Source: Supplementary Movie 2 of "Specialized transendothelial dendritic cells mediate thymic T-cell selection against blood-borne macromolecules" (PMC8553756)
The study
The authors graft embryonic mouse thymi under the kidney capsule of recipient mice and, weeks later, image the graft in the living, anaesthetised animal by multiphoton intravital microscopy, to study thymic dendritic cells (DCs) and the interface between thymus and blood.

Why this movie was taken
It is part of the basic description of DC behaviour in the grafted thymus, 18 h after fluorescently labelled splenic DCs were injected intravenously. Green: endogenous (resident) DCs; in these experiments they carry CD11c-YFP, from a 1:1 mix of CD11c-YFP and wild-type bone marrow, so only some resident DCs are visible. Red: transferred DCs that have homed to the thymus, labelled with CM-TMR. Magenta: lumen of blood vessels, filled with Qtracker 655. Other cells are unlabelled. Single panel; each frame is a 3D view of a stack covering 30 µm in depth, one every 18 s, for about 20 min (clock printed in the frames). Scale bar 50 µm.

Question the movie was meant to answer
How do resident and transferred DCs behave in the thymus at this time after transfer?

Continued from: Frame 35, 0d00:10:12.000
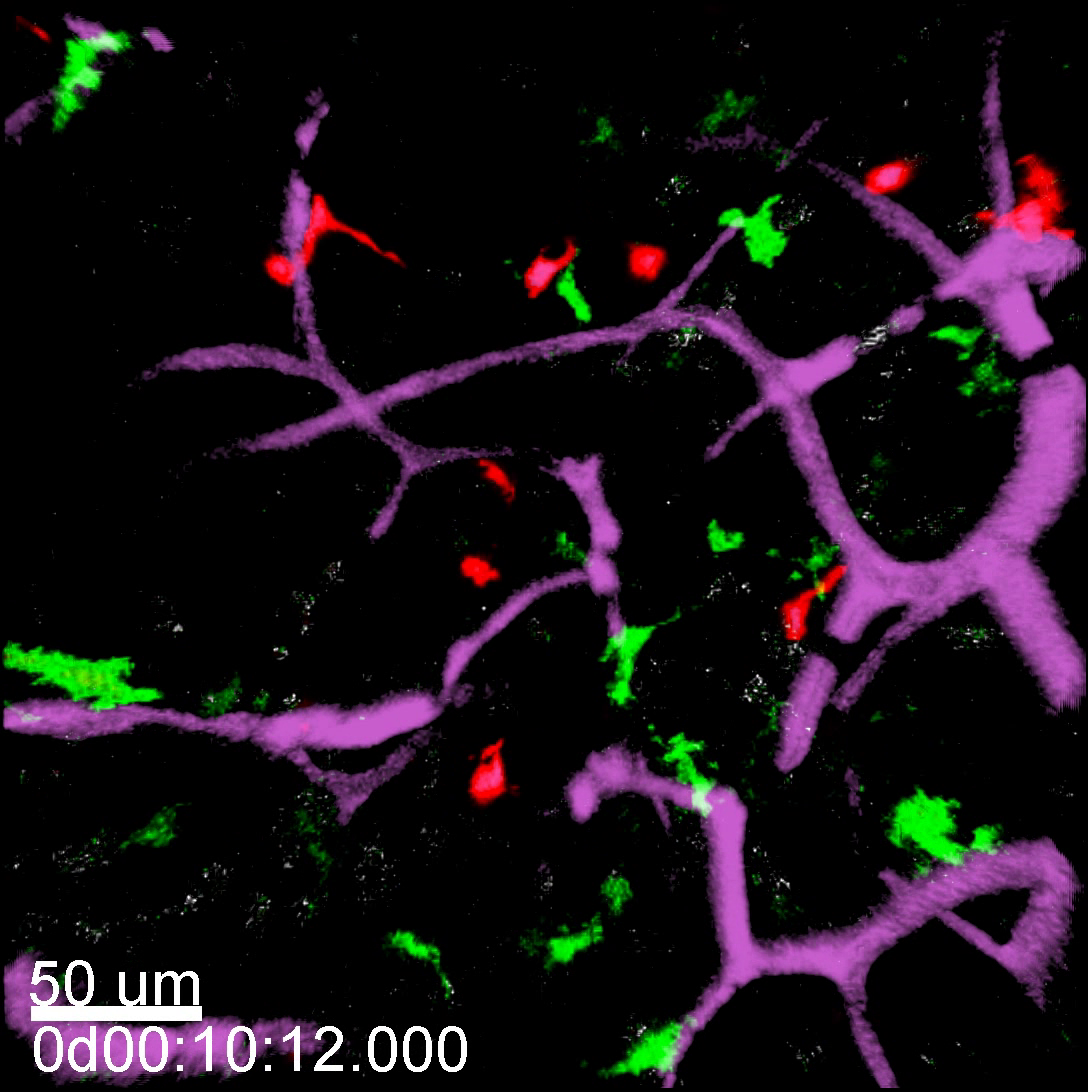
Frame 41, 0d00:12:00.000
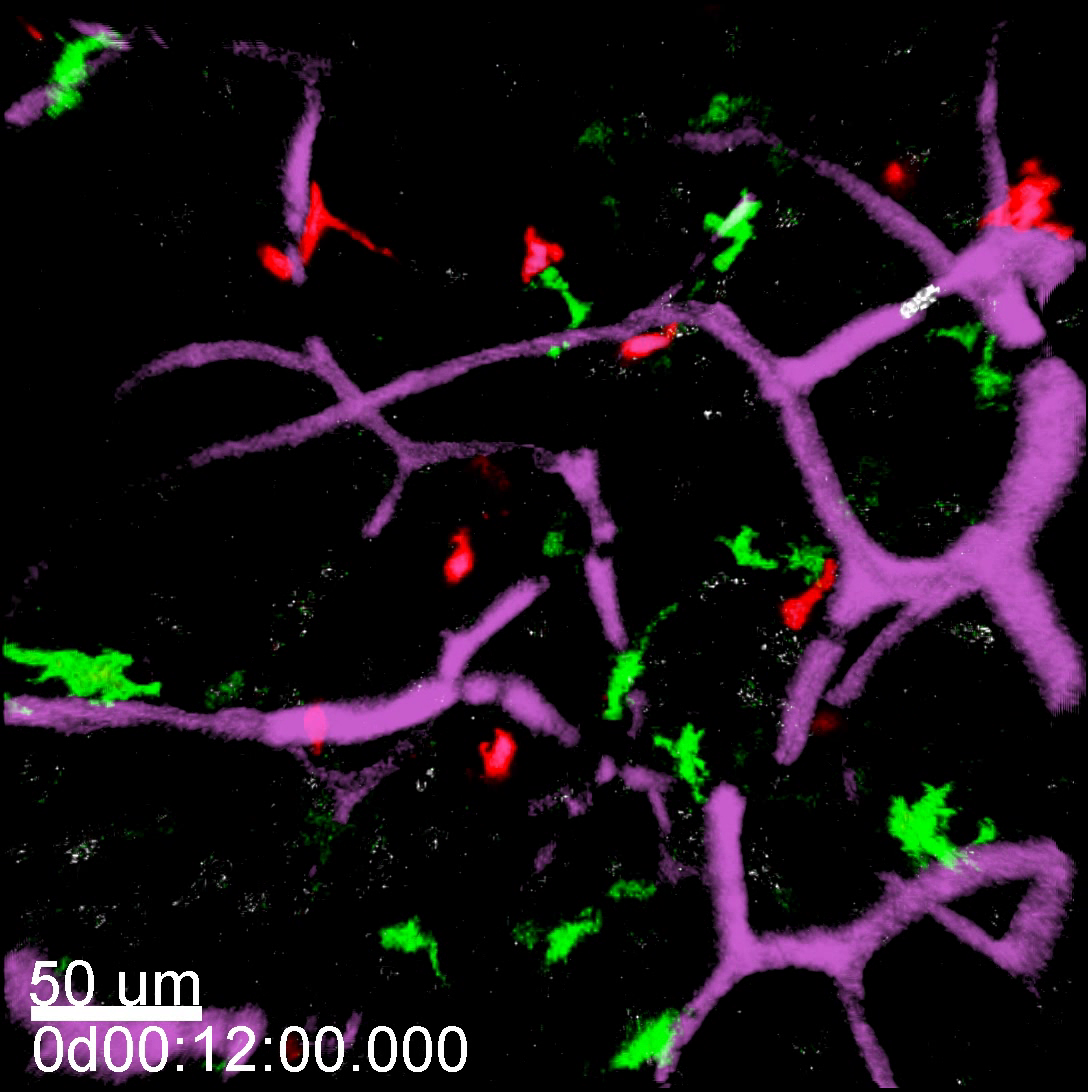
A transferred DC shows how fast a newcomer can switch from rest to crawling. The rounded CM-TMR cell above the main vessel holds still at first, then elongates, crosses over or under the vessel branch point and stretches along the opposite side, covering about 25 µm in 90 s. That speed suits amoeboid crawling around the wall, and it emerges on the far side rather than being swept off by blood, so entry into the lumen is unlikely. Another newcomer now overlaps the lower-left vessel and stays put, so it is not free in the flow.

The resident strand lengthens again between its newcomer partner and the main vessel, so the association I called loosening persists. The resident at the neighbouring capillary flattens along it and keeps overlapping it for more than a minute, longer than its earlier touches. Near the junction newcomer, a resident extends an arm toward its neighbouring resident. Two newcomers dim individually, probably by moving deeper.

Perfusion stays uneven. A Qtracker-free gap runs along the side capillary to the central one, about 30 µm in a minute, and leaves it filled. The granular plug in the right branch keeps sliding toward the upper-right junction, now with dye flanking it, so it no longer excludes all plasma.

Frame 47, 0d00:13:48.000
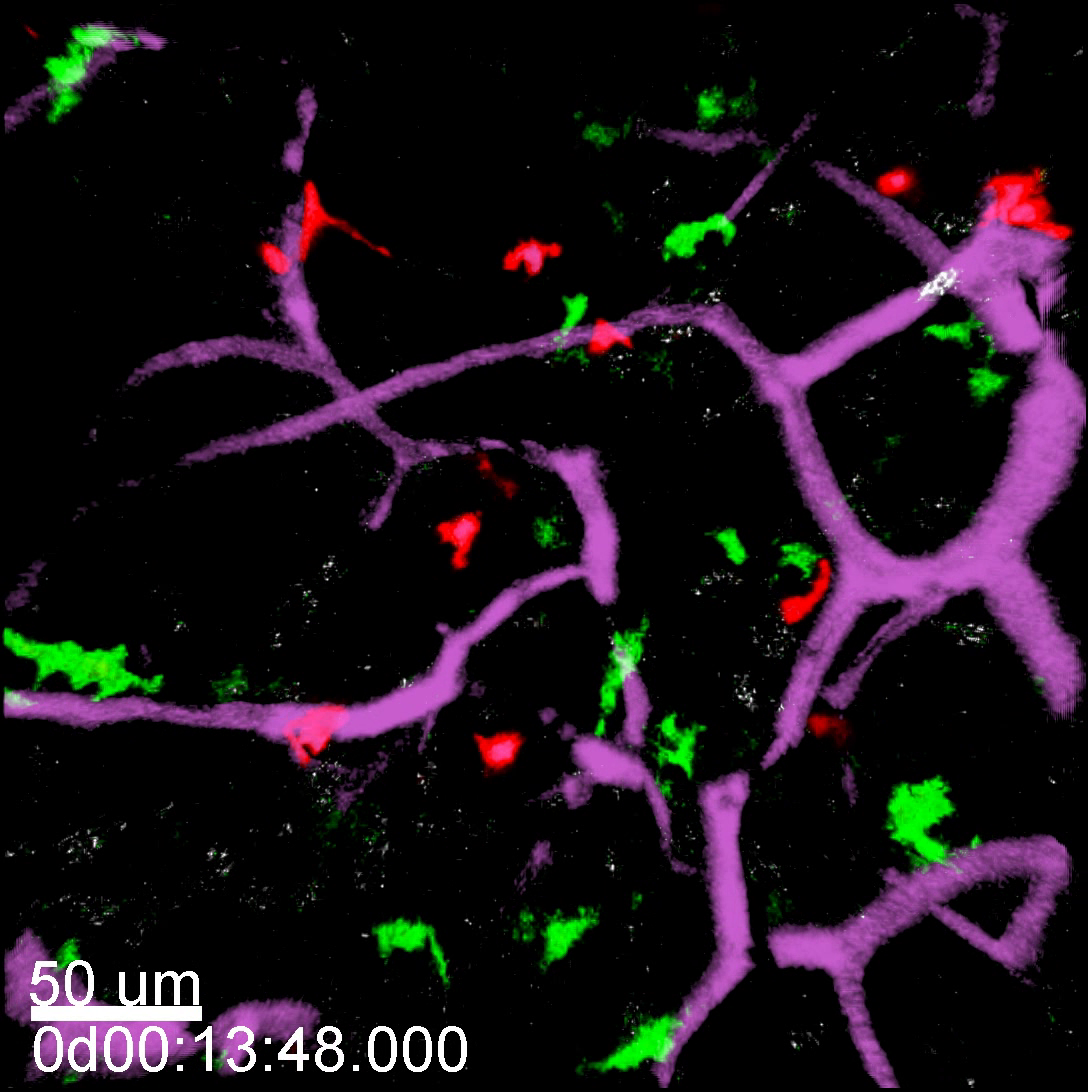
The resident DC above the main vessel changes its apparent newcomer partner as its reach shortens. Its strand pulls back from the upper CM-TMR-labelled cell, which spreads sideways about 12 µm away. The newcomer that had crossed the vessel turns back along the wall and ends overlapping it beside the strand's foot, so crossing did not commit it to leaving. Another newcomer, a sliver on the lower-left vessel, broadens across the wall, consistent with perivascular spreading. The junction newcomer stays tethered while the nearby resident withdraws its arm.

The branched resident keeps its position and now overlaps a capillary that has refilled above and below it. This DC therefore probably lies along the vessel rather than at its end.

In the lower vessel, a Qtracker-free gap about one cell wide shifts stepwise some 30 µm to the next junction in 90 s, with filled lumen on both sides. A slowly moving unlabelled blood cell, or a short column of them, fits this directed travel. At about 20 µm/min it moves no faster than the crawling DCs, so blood in this segment is probably almost stationary.

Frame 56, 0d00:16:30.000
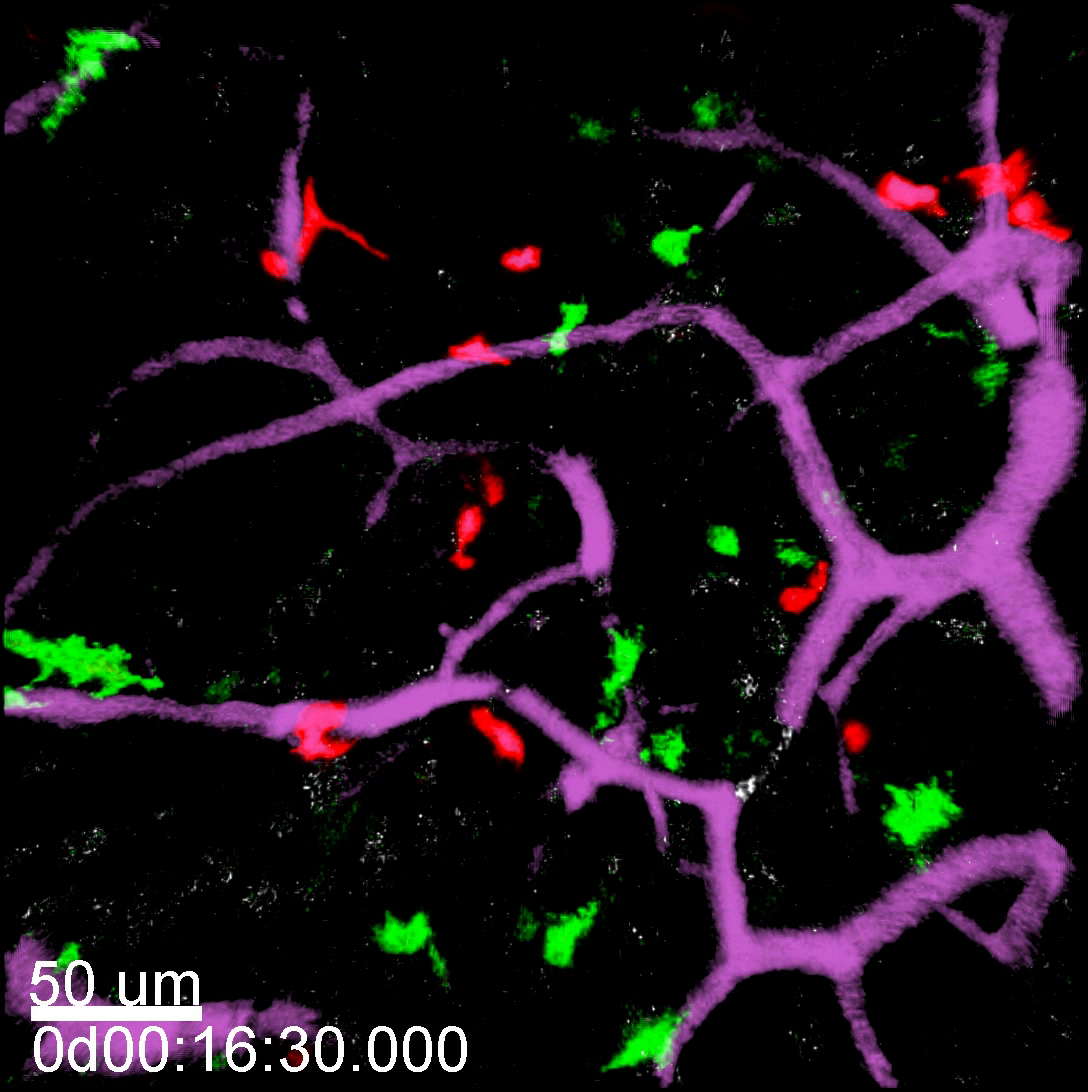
One transferred DC remains the long-range mover, while the residents mostly draw in. The CM-TMR-labelled cell beside the resident strand's foot slips to the other side of the main vessel, then crawls along the wall, slowly at first, covering about 27 µm in the last 90 s (about 18 µm/min). The resident keeps its foot at the vessel, so that meeting lasted only about a minute and a half; perhaps the wall gives the newcomer a track. Another newcomer, below the lower-left vessel, stretches until its tip lies at or near the wall. The junction newcomer stays anchored.

Among residents, the cell at the neighbouring capillary rounds up and withdraws its arm, and the large one above the lower-right vessel pulls in its broad foot, leaving at most a thin contact.

The lower-left vessel fills stepwise with Qtracker over about a minute, linking to the vessel network on the right, and the moving gap closes, which fits flow resuming as a plug clears. Almost at once another segment stalls: the vessel joining the large branch to the lower junction loses dye from its lower end, and granular material fills the gap and lengthens up the vessel. Unlabelled cells packing into the lumen would explain this, though their identity is not shown.

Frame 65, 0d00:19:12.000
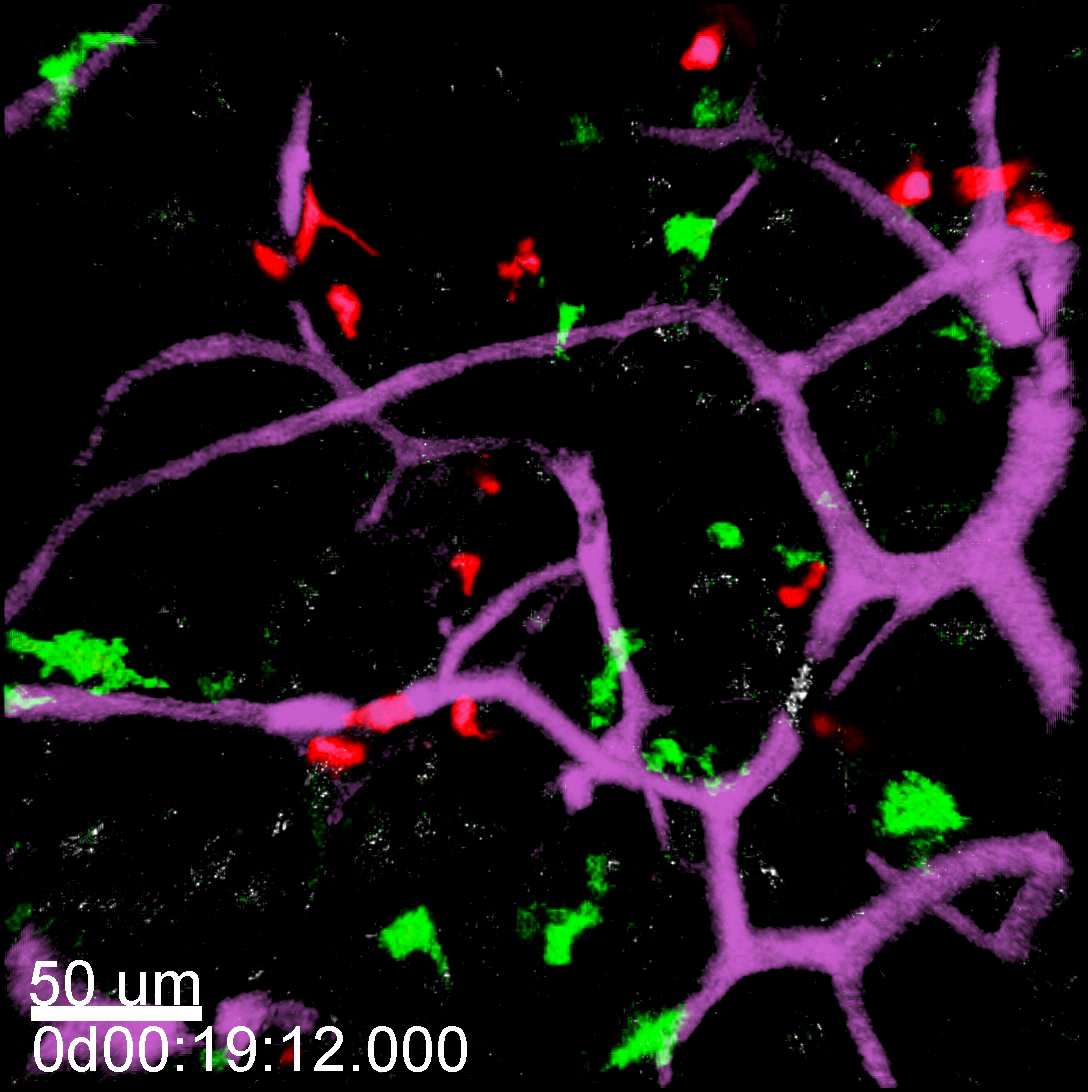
A newcomer that followed the vessel wall leaves it. The CM-TMR-labelled cell on the main vessel crawls about 40 µm in 2.7 min (roughly 15 µm/min), completing its crossing to the upper side, then moving along the wall and out into the parenchyma beside a side capillary, so the wall may guide it without holding it. Below, another newcomer pulls up about 10 µm and settles against the lower-left vessel. The newcomer already there gives way to two bodies, one stretched across the lumen's full width. It may be a lobed cell or two cells separating, on the wall or inside. By contrast, the junction newcomer remains anchored.

Residents keep touching vessels: the cell at the neighbouring capillary spreads back to its end, and the strand's foot holds on the main vessel. The branched resident now lies along a continuous filled capillary, which supports a perivascular position.

The central capillary and lower-left vessel reconnect, so perfusion resumes there, while the granular plug in the vessel above the lower junction moves some 25 µm up it (about 9 µm/min) and dye refills behind. Its steady, one-way progress beside stationary DCs again favours a slow intraluminal plug over a depth shift.

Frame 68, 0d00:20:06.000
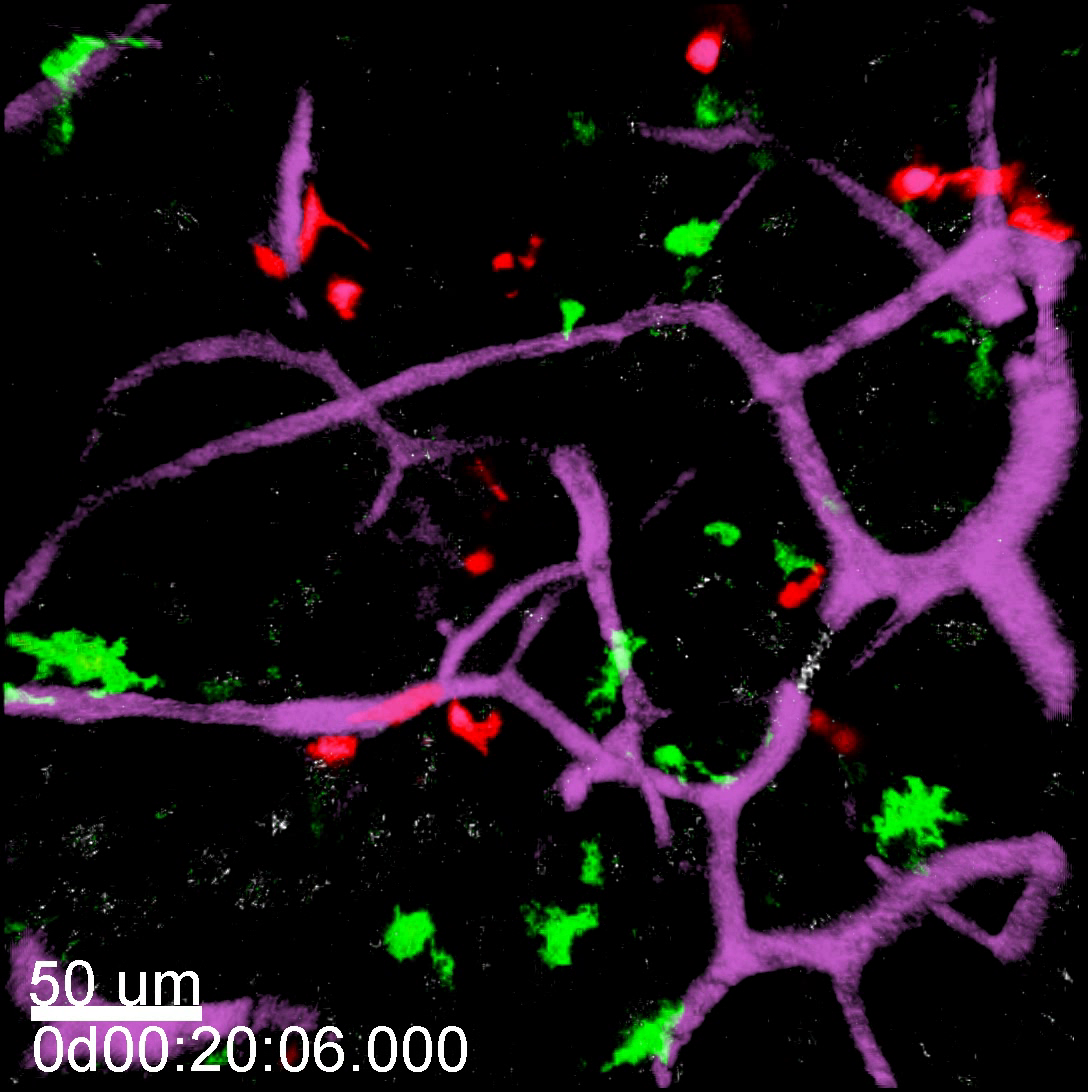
The movie ends with both DC populations remodelling mostly in place. On the lower-left vessel, the two CM-TMR-labelled bodies now look like separate cells: one lengthens from about 21 to 28 µm along the vessel's axis while the other contracts below. The first pushes its front forward about 8 µm in 54 s while its rear holds, so it is probably gripping the wall, though which side cannot be resolved. Its neighbour spreads a hooked arm, and a newcomer near the upper-right vessels bridges to one on the wall, in a few tens of seconds.

The tethered junction newcomer straightens while the resident beside it broadens and meets or overlaps it, so this association persists. The large resident above the lower-right vessel throws out spikes, and the branched one stays along its capillary, probably through actin-driven probing. The strand shortens to a wedge on the main vessel.

Over 20 minutes, then, one newcomer, probably the same cell throughout, made long excursions at 12–18 µm/min, but most newcomers stayed about as confined as the residents. Blood plugs kept creeping through the vessels, the last still moving. Vessel contacts and apparent DC meetings could support antigen sampling or exchange, but neither was shown.

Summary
Host blood perfuses the grafted thymus through a branching capillary network, and both DC populations occupy its walls and the parenchyma. Resident CD11c-YFP DCs mostly hold position while extending and retracting processes, probably through actin turnover. The branched resident touched its capillary at 0:00, let go by 3:36, and shifted about 25–30 µm to lie along it by 12:00–13:48. One resident crawled from a side capillary onto the main vessel by 4:48 and left by 6:36. Most CM-TMR-labelled newcomers are equally confined: over 90 s the median tracked newcomer moved about 2.6 µm and the median resident about 2.3 µm. The exception is a crawler at 12–18 µm/min. It crossed the main vessel by 3:36, was hidden around 7:00–8:00, probably re-emerged by 8:42, recrossed by 12:00, crossed again after 15:54 and entered the parenchyma by 19:12. Resident–newcomer meetings lasted from tens of seconds to many minutes. No antigen uptake or transfer was shown. Qtracker-free gaps travelled along several vessels at roughly 5–30 µm/min, best explained by slow plugs of unlabelled blood cells; depth drift may add smaller changes.

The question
The movie answers partly. At 18 h, transferred DCs occupy both perivascular and parenchymal positions, and most resemble residents in staying put and changing shape. The anchored newcomer with the thin process is visible at 0:00, 10:12 and 20:06; the crawler is best followed at 0:00–3:36 and from 10:12 through 13:48 to 19:12. Residents probe and remodel around vessels, as at 0:00, 4:48 and 13:48, with one clear vessel visit at 4:48. Tracks of about 15 newcomers and 18 residents, some of them fragments of the same cell, give no clear difference in typical displacement; only the crawler sets the newcomers apart. One field and incomplete resident labelling prevent a general comparison. Projection through 30 µm also leaves luminal, wall and merely overlying positions unresolved, so contact and function stay inferred.

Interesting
1. One newcomer appears to patrol the main vessel, crossing it three times and following its wall before leaving (2:24–19:12). Perivascular matrix, pericytes or chemokine may guide it; CCR2 ligand is enriched in the thymic perivascular space (PMC12626115). I am fairly sure of the path after 8:42, moderately sure it is the earlier cell, and unsure of the mechanism. Label pericytes and laminin, track cells in 3D, and block integrins or chemokine receptors.

2. Blood plugs crept along the vessels, sometimes with granular material visible in every channel (3:36–6:18, 9:36–13:48, 15:00–20:06), hundreds of times slower than the roughly 170 µm/s reported in native mouse thymus (PMC11293686). Crawling leukocytes, packed red cells or small clots could do this, and the graft or surgery may contribute. I am fairly sure the gaps travel, unsure what fills them. Label red cells, platelets and leukocytes, and line-scan the flow. Stalled blood might lengthen DC access to its antigens.

3. A newcomer and a resident stayed near each other beside the large vessel junction, overlapping or separated by a small gap, for most of 20 minutes. This could be a site for antigen exchange or just a shared adhesive niche. I am fairly sure they stayed close, unsure they touched. Load transferred DCs with a traceable antigen and measure its transfer at high resolution.

